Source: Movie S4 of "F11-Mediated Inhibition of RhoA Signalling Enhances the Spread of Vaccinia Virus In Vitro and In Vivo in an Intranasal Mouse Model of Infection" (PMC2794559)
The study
The authors ask what the vaccinia virus protein F11, which can bind the host cell signalling protein RhoA, does during infection. They compare the Western Reserve (WR) strain, which has normal F11, with a virus lacking F11 and a virus whose F11 is mutated in its RhoA-binding site, in cultured cells and in mice.

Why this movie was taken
It is the WR close-up in a set of three, one per virus, cropped from a 48 h recording of a developing plaque. A confluent monolayer of BS-C-1 cells (African green monkey kidney) under agarose is infected with WR virus encoding YFP-A3, a fluorescently tagged viral core protein. Left panel: phase contrast. Right panel: YFP-A3 signal (white), which marks infected cells. Both panels show the same field. Images were taken every 10 min with a 5x objective. The printed clock gives hours and minutes, 00:00 to 12:00; zero is the detection of YFP-A3 in the first infected cell, about 8 h after infection. No scale bar is given.

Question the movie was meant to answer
How do the shape, position and contacts of cells in the monolayer behave over these 12 h, if they change at all, and where and when is YFP-A3 signal seen?

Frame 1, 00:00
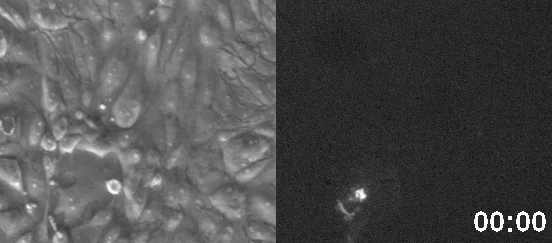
BS-C-1 cells are kidney epithelial cells. In a confluent sheet, they hold their places through adhesions to their neighbours and to the substrate, with actomyosin tension, controlled in part by Rho GTPases through ROCK and mDia, balancing those attachments. Vaccinia replicates its DNA in cytoplasmic factories and only then makes late proteins such as A3, a core component. YFP-A3 therefore reports a cell already well into the virus cycle, and cells in an earlier stage of infection would still be dark. Progeny virions then pass to neighbours, building a plaque; the agarose limits long-range spread through the medium. WR makes F11, which can bind RhoA, so the test is whether infected cells keep their shape, position and contacts as infection spreads.

At this point the sheet is largely intact: elongated and polygonal cells lie closely packed, many in aligned groups, and only a few are rounded and refractile. One main site has reached late expression, with a compact bright focus and a fainter curved band that probably mark a factory and virus around the nucleus. This cell is spread very thin: a faint YFP-A3 haze fills much of the smooth area around the focus and ends at the bright cell edges on its right, so that area is probably its flat cytoplasm rather than bare substrate. A weaker spot at the lower limit of the field may belong to the same cell or to a neighbour. The rest of the monolayer has no detectable YFP-A3.

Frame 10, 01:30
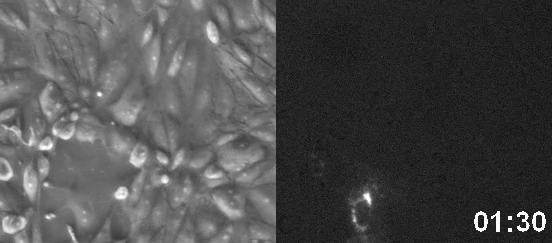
The first infected cell pulls in its thinnest cytoplasm, and cells around it lose spread area and neighbour contact, so the local sheet is opening. Until about 00:50 a faint YFP-A3 haze reached the right border of the smooth area; by 01:30 it has withdrawn toward the nucleus, leaving ground that is probably bare substrate. Bordering cells draw back or contract into brighter, thicker bodies, and the featureless area roughly doubles, to about 4 to 5% of the field. The rest of the first cell stays flat along the lower edge of the gap, while its YFP-A3 resolves into a ring around a dark nucleus with one bright perinuclear focus, consistent with accumulating cores.

Cells farther off, still without YFP-A3, also become compact and spindle-shaped. They could be infected but at an earlier stage: in HeLa cells F11 is made early and drives ROCK-dependent contraction from about 2 h after infection, through RhoC rather than RhoA, and inhibits RhoA signalling later (PMC5425256). Relaxed tension at a torn edge, or mitotic rounding, could also contribute. A very faint second YFP-A3 signal beside the gap is only tentative.

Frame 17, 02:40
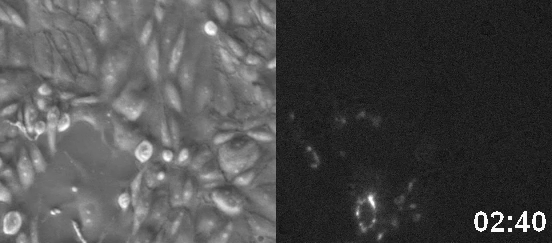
More cells bordering the gap reach the late phase of infection, and the sheet there keeps loosening. The spindle-shaped cell on the gap's left edge, tentative at 01:30, now shows a clear punctate YFP-A3 arc. Fainter signals appear beside the right edge from about 02:00 and along the upper edge by 02:20. Some of these cells had already contracted while dark, which supports my suggestion that shape change precedes late protein. Since late expression takes hours, they were probably infected before or around clock zero. The first cell keeps its perinuclear ring, now more evenly studded with puncta.

Contact loss is abrupt in places: a broad cell above the gap collapses into compact bodies within ten minutes, and a long strand along the left edge disappears. Motility persists, as one upper-edge cell extends a tapered process into the gap and a rounded cell on the left becomes flatter again. Reduced RhoA signalling through F11 could free such movement, but the WR movie alone cannot show that. A distant cell rounding without YFP-A3 may simply be entering mitosis.

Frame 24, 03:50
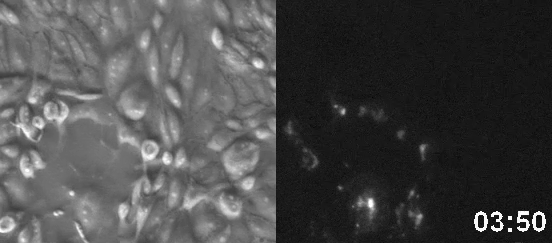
Late infection now extends farther around the gap, and the bordering cells keep giving up spread area and contacts. Two new sites of YFP-A3 appear on the upper-right rim. One is the refractile cell already rounded at 02:40: a faint haze across its whole body, just detectable since about 02:20, gathers into a bright spot by 03:10, as if diffuse core protein were collecting at a factory. That cell had rounded by about 02:00, so rounding again preceded detectable late protein, but only by tens of minutes. The distant sheet remains dark.

The process extended into the gap from the upper edge was short-lived: by 02:50 that cell had rounded up, leaving a thinner tail. The left-edge pair shortens more gradually, and a thin sheet at the upper right draws back, leaving fine strands, probably retraction fibres. Adhesions thus seem to release piecemeal; F11 acting on Rho signalling is one possible cause. Right of the gap, broad cells narrow into spindles and spaces open.

The first cell stays flat while its YFP-A3 ring breaks up around a bright focus with scattered puncta, perhaps as virions are transported. The distant rounded cell re-elongates without YFP-A3, compatible with mitosis, though daughters are not resolved.

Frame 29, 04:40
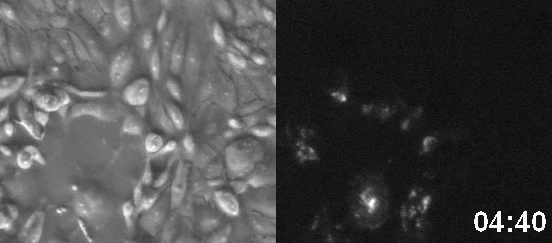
Cells to the right of the gap contract and re-spread within tens of minutes, and at least one of these changes looks like a division, while the gap itself barely enlarges. A bright angular cell becomes two irregular, refractile bodies at 04:00 that largely flatten by 04:20, as blebbing daughters would after cytokinesis; a brief contraction after adhesions let go is the alternative. A neighbouring spindle broadens abruptly by 04:30, then narrows again. Neither shows clear YFP-A3, so these cells may be uninfected or early infected, and dividing cells persist beside the loosened edge. Altered Rho signalling through F11 would suit fast adhesion turnover, but is not tested here.

Above the gap, a large cell without YFP-A3 gradually rounds up, another possible case of shape change preceding late protein.

Late infection advances mainly in cells already involved. Puncta multiply in the left and right rim cells, and faint signal extends along the upper-right rim from about 04:10. The first cell keeps its bright focus within a diffuse halo and remains flat, so abundant core protein does not require rounding.

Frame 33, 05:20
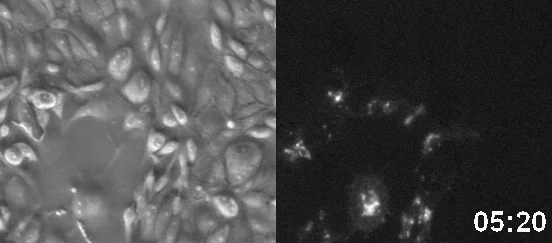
Cells beside the gap still appear to divide while neighbours lose their spread shape. The spindle that broadened at 04:30, without clear YFP-A3, narrows with a band across its middle at 04:40 to 04:50, shows two separated bright transverse bands at 05:00, becomes two irregular bodies at 05:10, and these flatten by 05:20. That order fits chromosome alignment and separation, cytokinesis and re-spreading, although a contracting cell that fragments is not excluded. It also strengthens the division reading of the similar 04:00 event. Such a cell could be uninfected or early infected.

Contraction also continues. A flat cell next to a refractile spindle at the upper right condenses from 05:00, and a large cell above the gap rounds further, both without obvious YFP-A3. The YFP-A3-positive round cell on the right rim instead broadens slightly.

Late expression strengthens around the rim, and a faint YFP-A3 streak now reaches outward on the right, possibly a newly expressing flat cell. The gap grows only slightly, from about 8% to 10% of the field.

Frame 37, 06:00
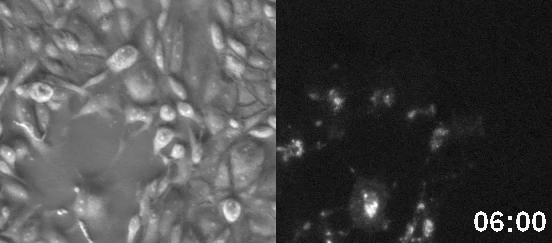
Cells to the right of the gap now lose contacts by moving apart as well as by contracting. One compact body travels away from the gap's upper-right corner, trailing a long thin process by 05:50. The paired cells above it separate: one rounds, the other draws out its own tail. A body that advances while its rear stays anchored suggests poor tail retraction, which normally needs RhoA–ROCK contractility, so F11 inhibition is plausible but untested here. None of these bodies shows distinct bright YFP-A3. Farther right, a dark refractile cell also becomes pear-shaped, keeping a thin upward strand.

Rounding can reverse: of two large cells above the gap, the lower flattens by 06:00 while the upper condenses and elongates.

Late expression spreads modestly. The faint streak on the right broadens into a diffuse patch, strengthening my newly expressing flat-cell reading, though the tailed cells overlap that area. From about 05:40, signal also emerges at the already rounded upper-left cell, another case of shape change preceding detectable late protein. The first cell stays spread around its bright focus.

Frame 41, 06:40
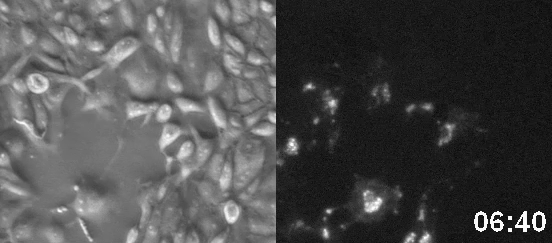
The sheet right of the gap keeps coming apart, with cells exchanging rounded and elongated shapes rather than only shrinking. At the upper-right corner, one of the separated pair stays round while the other flattens into a wedge with a tail pointing away from the gap. A broad cell beyond it condenses into a refractile spindle by 06:30, and a space opens between them. The diffuse YFP-A3 patch overlaps that space, so it may hold a very thin infected cell rather than bare substrate. The body that had travelled from the corner broadens again, showing that its adhesion is not permanently lost. F11 limiting RhoA signalling could favour such turnover, but this remains untested here.

Late expression intensifies around the existing rim, including in the rounded upper-left cell, and also reaches outward: a thin string of puncta, clearest from 06:10, curves away from the lower right rim among cells with no bright focus of their own. The left-edge cell's puncta draw into a compact cluster. In the first cell, the central focus opens into a clustered ring and puncta appear at its right margin from 06:30, possibly virions moving outward or signal in a neighbour. The main gap barely grows.

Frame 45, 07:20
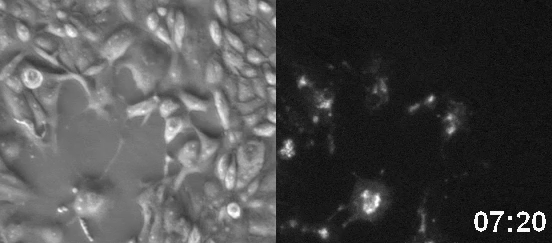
The sheet above the gap now tears open from within, as a broad flat cell there withdraws its left margin. The edge draws inward step by step from 06:50 and is concave by 07:20, with smooth, probably bare substrate beside it. This cell has no clear YFP-A3, so late core protein is again not needed for adhesion loss. The YFP-A3-positive cell lies across the new opening. A small oval neighbour flattens while remaining joined to cells above by a stretched process, suggesting incomplete detachment; weakened RhoA-dependent contractility would fit but is unproven.

Right of the gap, the diffuse YFP-A3 patch retreats as the adjoining space widens, supporting a thin infected cell that has pulled back. The body that had travelled there re-spreads abruptly by 07:20.

The first cell, which has stayed fairly flat since it lost its thinnest cytoplasm by 01:30, draws its halo inward again and leaves thin, partly YFP-A3-labelled processes, probably retraction fibres. A strongly expressing cell at the lower edge leaves view by 06:50, by migration or detachment.

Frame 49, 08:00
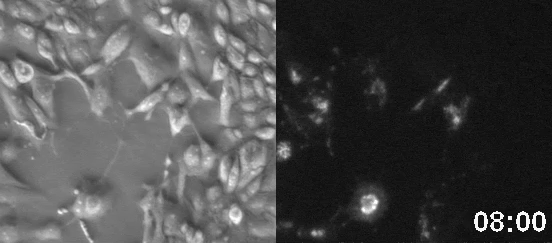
Cells right of the gap separate further but stay tethered, so the main gap and the pocket to its right now nearly merge. A wedge-shaped cell rounds up beside its lower neighbour. The thin strand joining it to the pronged rim cell lengthens and is the main link left across the opening. Above, the small cell with the stretched process draws its body back into that process and becomes a spindle. The link therefore still holds firmly, and "incomplete detachment" at 07:20 was too simple. The concave edge keeps its shape. A nearby oval cell turns angular and refractile without clear YFP-A3.

YFP-A3 now follows changing cell shape. As the upper-right rim spindle elongates, its signal resolves by 07:50 into two aligned streaks, probably cores on either side of the nucleus, and the pronged cell's signal spreads into its arms. The first cell loses most labelled processes while its halo rounds around a compact ring. Most change is thus redistribution of cores, but the flat cell at the left edge, nearly dark before, gains faint lines of puncta along its length from about 07:30. Persistent tails would suit F11-weakened RhoA contractility, untested here.

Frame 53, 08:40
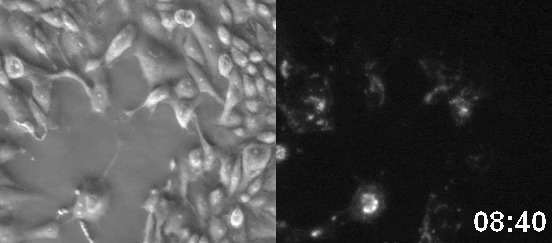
Late infection now catches up with cells that had already changed shape. The broad cell that withdrew its margin at 07:20 while still dark gains faint YFP-A3 puncta from about 08:20, clearer by 08:40, again placing adhesion loss before detectable core protein. A weak signal also appears at the rounded pair right of the gap, still tentative. The aligned streaks in the rim spindle bend and break up, so its cores remain mobile.

The gap meanwhile grows upward. The opening that tore above it at 07:20 becomes almost continuous with the main gap by 08:40, as the film between the left rim cell and the rim spindle's tail thins to fine fibres, and together they reach about a fifth of the field.

Contacts can also re-form. The wedge-shaped cell beyond the rim extends its tail to meet the neighbouring spindle by about 08:20, partly closing the space between them. The tethered cell below draws out along its strand, which still holds. Such motility would suit F11-altered RhoA signalling, untested here.

Higher in the sheet, an oval refractile cell without clear YFP-A3 pinches into two joined round bodies, probably cytokinesis, so division continues nearby.

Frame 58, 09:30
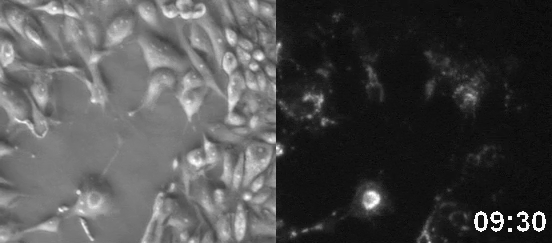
The last strong tether across the opening now lets go, so the gap and the pocket to its right merge. The tailed cell's strand slips from the pronged rim cell between about 09:00 and 09:10, and its tip then shortens toward its own body while fine fibres remain beneath the rim cell. Release and recoil show that some contractility persists, so tail retraction is not abolished. The rim spindle also moves its body up against the broad cell above and arches, its tail tip still anchored: advance continues with a slow rear.

Late infection spreads outward. The rounded pair right of the gap, tentative at 08:40, now carries a clear group of puncta, and from about 09:20 puncta appear along the spindle bordering the pocket, probably the cell that condensed while dark at 06:30. Puncta also scatter more widely in the pronged and broad cells, while the first cell's cores close into a compact ring.

Higher up, the pinched pair becomes a row of joined round bodies, perhaps blebbing daughters or another dividing cell.

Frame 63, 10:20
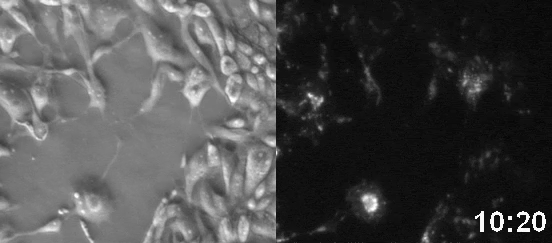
Late-infected cells keep releasing adhesions, yet they can still spread. Right of the pronged rim cell, a cell with YFP-A3 puncta loses its downward attachment between 09:30 and 09:40. Its tail shortens quickly and its body then slowly condenses, leaving it separated from the oval cell below; its puncta become more clustered. The rim spindle's anchored tip also draws in, leaving a blunt rear. The "slow rear" noted at 09:30 was therefore delayed release rather than lasting failure, arguing that actomyosin contraction is not abolished even if F11 weakens RhoA signalling.

The refractile pair right of the gap flattens between 10:00 and 10:10, its puncta spreading with the cell, so late infection does not fix cells in a rounded state.

Above the gap, a cell first flattens, then a hole opens beside it, leaving a narrow bridge between the left rim cell and the broad cell. Another small opening appears by the left-edge group. Faint YFP-A3 streaks and puncta strengthen in the upper-left sheet, probably further cells reaching late expression. The first cell's ring becomes a lopsided cluster.

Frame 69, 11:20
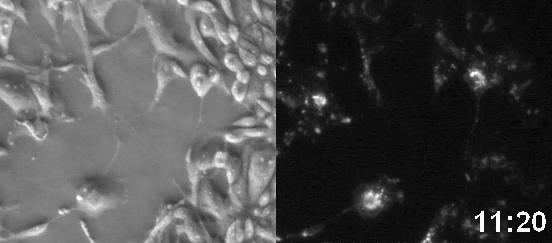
The pronged rim cell, long positive for YFP-A3, contracts while staying tethered, so its adhesions fail unevenly. Its upper half, together with the round cell lying against it, crumples from about 10:40, and its scattered puncta gather into a bright, compact arc by 11:10. One of the fine fibres left beneath it when the strand let go at 09:10 becomes distinct and reaches toward the cells across the opening; faint YFP-A3 appears along it from about 10:50. Signal there suggests that cytoplasm and perhaps virions remain in the fibre; transfer to another cell is not shown. Contraction with a persistent tail fits spatially uneven Rho–ROCK control, though the movie cannot isolate F11's role.

Farther right, the cell that lost its downward attachment at 09:40 stays compact with clustered puncta. A second, smaller round body stands beside it by 11:00, through division, blebbing or a neighbour rounding up. A hole opens within the lower-right group, leaving an arch. Faint YFP-A3 spreads among contracted cells at the right, extending late infection outward. The first cell re-spreads slightly on its right by 11:20, carrying puncta with it.

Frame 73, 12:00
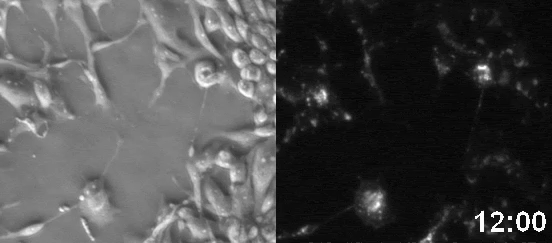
The tethered late-infected cell completes its collapse: its tapered lower end pulls into an almost spherical body by 12:00, and its YFP-A3 arc condenses into a compact patch. Its thin, faintly labelled strand still reaches the cells below, so cortical contraction and adhesion release remain uneven. The first cell's re-spreading was brief. Its right margin begins to withdraw by 11:40, leaving a compact body with short spikes, probably retraction fibres.

To the right, most cells in a cluster round up without strong YFP-A3. The small round body first seen at 11:00 enlarges and shows two parallel bright bands at 12:00, resembling the probable chromosome separation at 05:00. It is therefore more likely a separate cell rounding for mitosis than a fragment of its neighbour. A spindle below rounds by 11:50, while its neighbour flattens toward the gap. Mitosis and infection-linked contraction therefore probably coexist.

Over 12 h, a nearly continuous sheet became separated, motile and tethered cells, often changing shape before detectable YFP-A3. In HeLa cells, early F11-driven contraction runs through RhoC and ROCK, whereas RhoA inhibition later favours migration (PMC5425256). Both would fit here, but this movie alone cannot separate them or show that F11 is responsible.

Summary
A confluent BS-C-1 sheet stays closed while adhesions to neighbours and substrate resist actomyosin tension. Vaccinia infection dismantled that balance around one site. At 00:00 one thinly spread cell had reached late expression, with YFP-A3 core protein near its nucleus and a faint haze across its flat cytoplasm, and most of the sheet was tightly packed. By 01:30 that cell had drawn in its thin margin and bordering cells were contracting; by 04:40 YFP-A3 cells ringed a gap. From about 06:00 cells on its right moved apart, some trailing tails. The sheet above tore from about 07:00, and by 09:30 the openings had merged. The smooth area grew from about 2% to a third of the field. At 12:00 stretched, branched and rounded cells, some joined only by strands, surrounded it.

Cells still re-spread, remade contacts, divided and retracted tails, so adhesion and contractility were disturbed, not abolished. Several lost shape before showing YFP-A3. This fits early F11: in HeLa cells it drives contraction through RhoC and ROCK within hours, and inhibits RhoA later, favouring migration (PMC5425256). Uninfected neighbours could also have responded to lost tension.

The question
With WR, cells did not keep their shape, position or contacts. They rounded, elongated, migrated and detached from neighbours, turning a nearly continuous sheet (00:00) into separated or tethered cells around a wide opening (09:30, 12:00). YFP-A3 began mainly in one cell, appeared around the gap rim (02:40 to 04:40), then farther above and to the right (06:00 to 12:00), mostly as perinuclear clusters or scattered puncta. The most distant cells changed less.

The movie answers the descriptive question clearly. It answers only partly when each cell was infected, because early infection is dark. It cannot by itself implicate F11. In the matching ΔF11L close-up the sheet stays largely closed although YFP-A3 spreads widely, and the F11-VK close-up opens only small gaps (about 5% of the field in each). The opening is therefore not a simple result of late infection, and F11 with its RhoA-binding site promotes it, with one movie per virus. F11-VK still contracts HeLa cells early (PMC5425256), so the site may matter more for detachment and migration than for early contraction.

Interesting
1. Several cells contracted or withdrew before YFP-A3 was detectable, such as the broad cell above the gap (changed by 07:20, puncta from about 08:20). An early viral protein, or pulling by neighbours, could cause this. The order is fairly certain, though weak signal may be missed at 5x; one rounded rim cell carried a faint haze before its bright spot. An early-promoter reporter, with a block on DNA replication, would separate these.

2. The first YFP-A3 cell lost its thin margin by 01:30 but then stayed almost in place for 12 h while neighbours left. Late infection may restore adhesion, as HeLa cells re-spread while F11 declines (PMC5425256), or this cell may simply lack neighbours pulling it. Its persistence is clear, the cause a guess. Tracking many cells by time since early expression, with adhesion markers, would test it.

3. Long strands from two infected cells carried faint YFP-A3 (12:00). They could be passive retraction fibres or routes for virions. The signal is moderately certain, transfer unproven. High-resolution imaging with membrane and actin labels, plus tracking of single cores into dark recipients, would test this.

